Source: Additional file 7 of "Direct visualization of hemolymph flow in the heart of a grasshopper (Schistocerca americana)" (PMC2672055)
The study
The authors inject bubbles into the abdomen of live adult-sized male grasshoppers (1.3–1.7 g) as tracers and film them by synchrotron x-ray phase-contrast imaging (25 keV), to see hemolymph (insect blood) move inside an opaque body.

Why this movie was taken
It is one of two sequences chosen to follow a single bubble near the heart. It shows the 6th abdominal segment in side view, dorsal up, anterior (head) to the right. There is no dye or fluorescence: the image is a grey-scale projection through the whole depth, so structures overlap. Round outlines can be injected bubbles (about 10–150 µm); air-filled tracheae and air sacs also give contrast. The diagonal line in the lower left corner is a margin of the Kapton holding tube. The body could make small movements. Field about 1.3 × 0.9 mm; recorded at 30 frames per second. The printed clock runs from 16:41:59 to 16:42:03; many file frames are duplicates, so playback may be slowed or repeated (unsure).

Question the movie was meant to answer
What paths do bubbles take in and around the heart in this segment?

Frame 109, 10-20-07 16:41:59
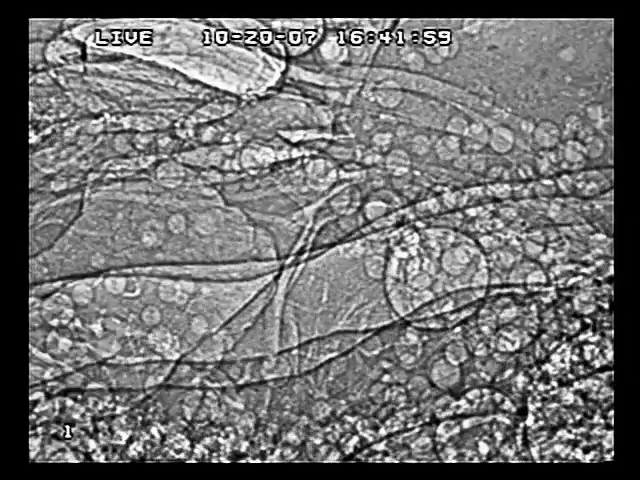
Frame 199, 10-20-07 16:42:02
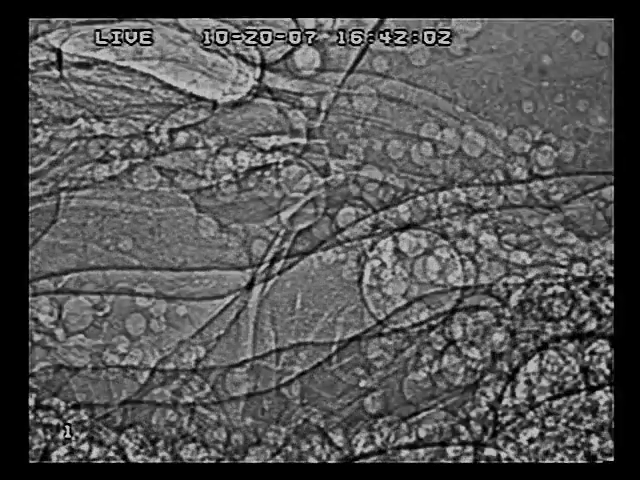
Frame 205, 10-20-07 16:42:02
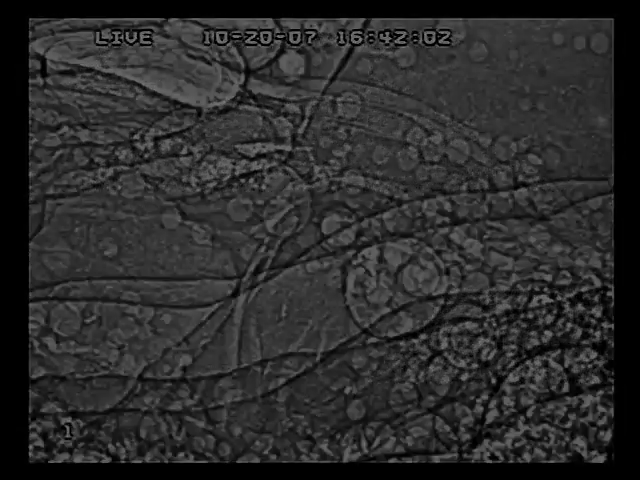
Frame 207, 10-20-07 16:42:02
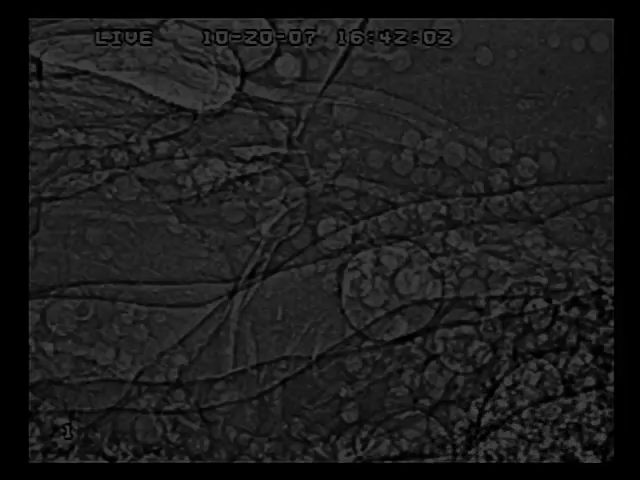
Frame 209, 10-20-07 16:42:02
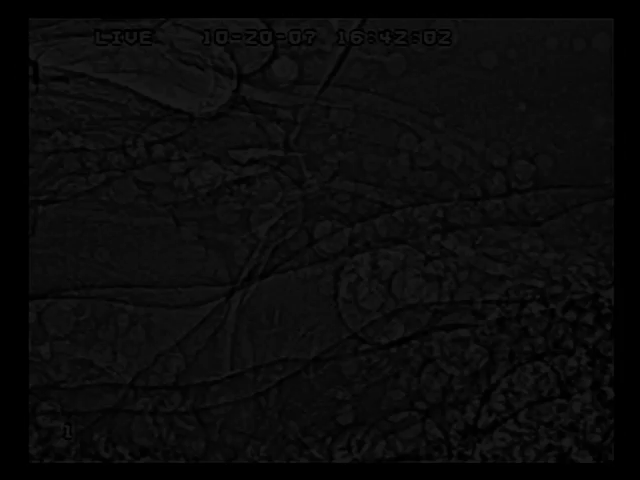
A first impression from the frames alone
Sudden dorsal-headward leap of a bubble, followed by a slower headward glide. Seen in frames: just after 42:02 the marked bubble's path goes from riding with tissue to about 0.4 mm in about 0.1 s, then a glide near 0.6 mm/s. The posterior paired edges spring apart and all tissues dip bellyward at the same moment. Established: a relaxing insect heart draws hemolymph in through valved ostia. Inference: fast transit of a narrow inlet followed by slower travel in a wider channel fits ostial entry, and the slowing is as telling as the leap. A squeeze of sinus fluid by the abdomen is the main alternative. Identity is weak, because the main jump falls between two video frames and other fast outlines lie nearby.

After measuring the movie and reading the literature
Bubble's jump into grasshopper heart, already reported
The one marked bubble's sudden jump toward the back, followed by a slower drift toward the head, is the very event the authors published as possible entry through a heart valve, but the bubble cannot be resolved during the jump itself.

Insect blood returns to the tubular heart through slit-like valves, the ostia. The reader saw a marked bubble leap toward the back and head, then glide headward, and suggested entry through such a valve. This is one event in one movie.

The test that matters most came out unhelpfully. Frame 183 is the unmarked twin of marked frame 785. At the marked place it looks like background, while the same search finds a genuine bubble nearby. The rim beside the marker is also weak in all three leap frames, but that score is equally low on 6 of 20 frames of the sister movie, so it does not show absence. At the marked speed, a 16 ms exposure would smear a bubble over about 58 px. Identity is therefore neither shown nor refuted.

The rest of the observation holds. The marker moves about 0.27 mm in one video frame and about 0.37 mm in two. One large outline then glides unmarked at about 0.6 mm/s. In 43 sampled frames it is the only outline of 16 px radius or more found in that dorsal region, which favours a single bubble. Two smaller outlines present in frame 183 and not found in 185 keep a splice possible. Four of four tissue patches shift bellyward by 9-12 um, and the posterior edges part from 9 to 17 px. Narrowing of the bubble's own pocket was seen by eye only.

The slowing is poor evidence for a narrow inlet opening into a wider channel. The bubbles are buoyant, dorsal is up, and the authors note that they mark the dorsal edge of the lumen; a bubble reaching a roof also slows. The headward glide is not specific, because a smaller neighbour drifts headward too.

The leap repeats in neither of two other movies opened. In Additional file 6 the one marked entry proceeds in steps of at most 36 px, easier to follow by continuity. Additional file 5 was only sampled.

The source paper reports the event fully. Fig. 4B plots this track with its gap and an arrow at the presumed ostium; the legend describes 'a large movement to the upper right' and warns that other possibilities remain. Entry through segmental ostia is also described in mosquitoes.

I judge one bubble entering an ostium about 55% likely, a splice about 30%, and a squeeze beside the heart about 15%. Valve, suction and beat phase are untested. The only addition is a caution about unresolved frames; high-speed imaging with few bubbles would decide.

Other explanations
1. The mark joins two different bubbles, about 30%. For: nothing resolved at the mark in frame 183; two other outlines (radius 10.5 at (580,72), 14.5 at (596,80)) are present in that frame and not found in 185. The 14.5 px outline fits the roughly 16 px pre-leap size as well as the later 18 px one does, so the leaping bubble may have gone there instead. Against: only one 16 px or larger bubble shows up dorsally, just when expected.
2. Same bubble, squeezed out of the pocket and passing beside the heart in projection, about 15%. For: whole-field shift, pocket narrowing by eye. Against: it then glides headward with another bubble in the supposed lumen, though projection cannot place either.
On the slowing: a narrow inlet opening to a wider channel is not needed. Stokes rise of an 80 um bubble in water is about 3 mm/s (my calculation), dorsal is up, and the authors say buoyant bubbles mark the dorsal edge of the lumen. A bubble reaching a roof also slows.

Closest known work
Nearest: PMC2672055 (source, opened and read): same event, same movie, same interpretation with a caveat. Left as new: only the measured lack of a resolved bubble at the mark. PMC2944847 (opened, passages read): mosquito microsphere tracking; blood enters through segmental incurrent ostia, and abdominal contraction speeds dorsal flow outside the heart; differs in species and method, and no single-particle entry like this in the passages read. PMC6121077 (opened, passages read): ostia of segments 2-7 used in headward beating of mosquitoes. PMC10036482 (search result only, not opened): S. americana wing and body particle tracking.

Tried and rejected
Automatic circle fit before the leap: locked on interior texture, not used. Dark-rim score as proof of absence: rejected after the control in Additional file 6 gave equally low scores on 6 of 20 frames. Marker removal: alters contrast inside the disc, so the unmarked twin, frame 183, was used. Automatic pocket width at x=445: jumped between edges. 'Not visible, therefore two bubbles': rejected, because a blur of about 58 px is expected. Base rate of large outlines: came out for a single bubble, not against it.

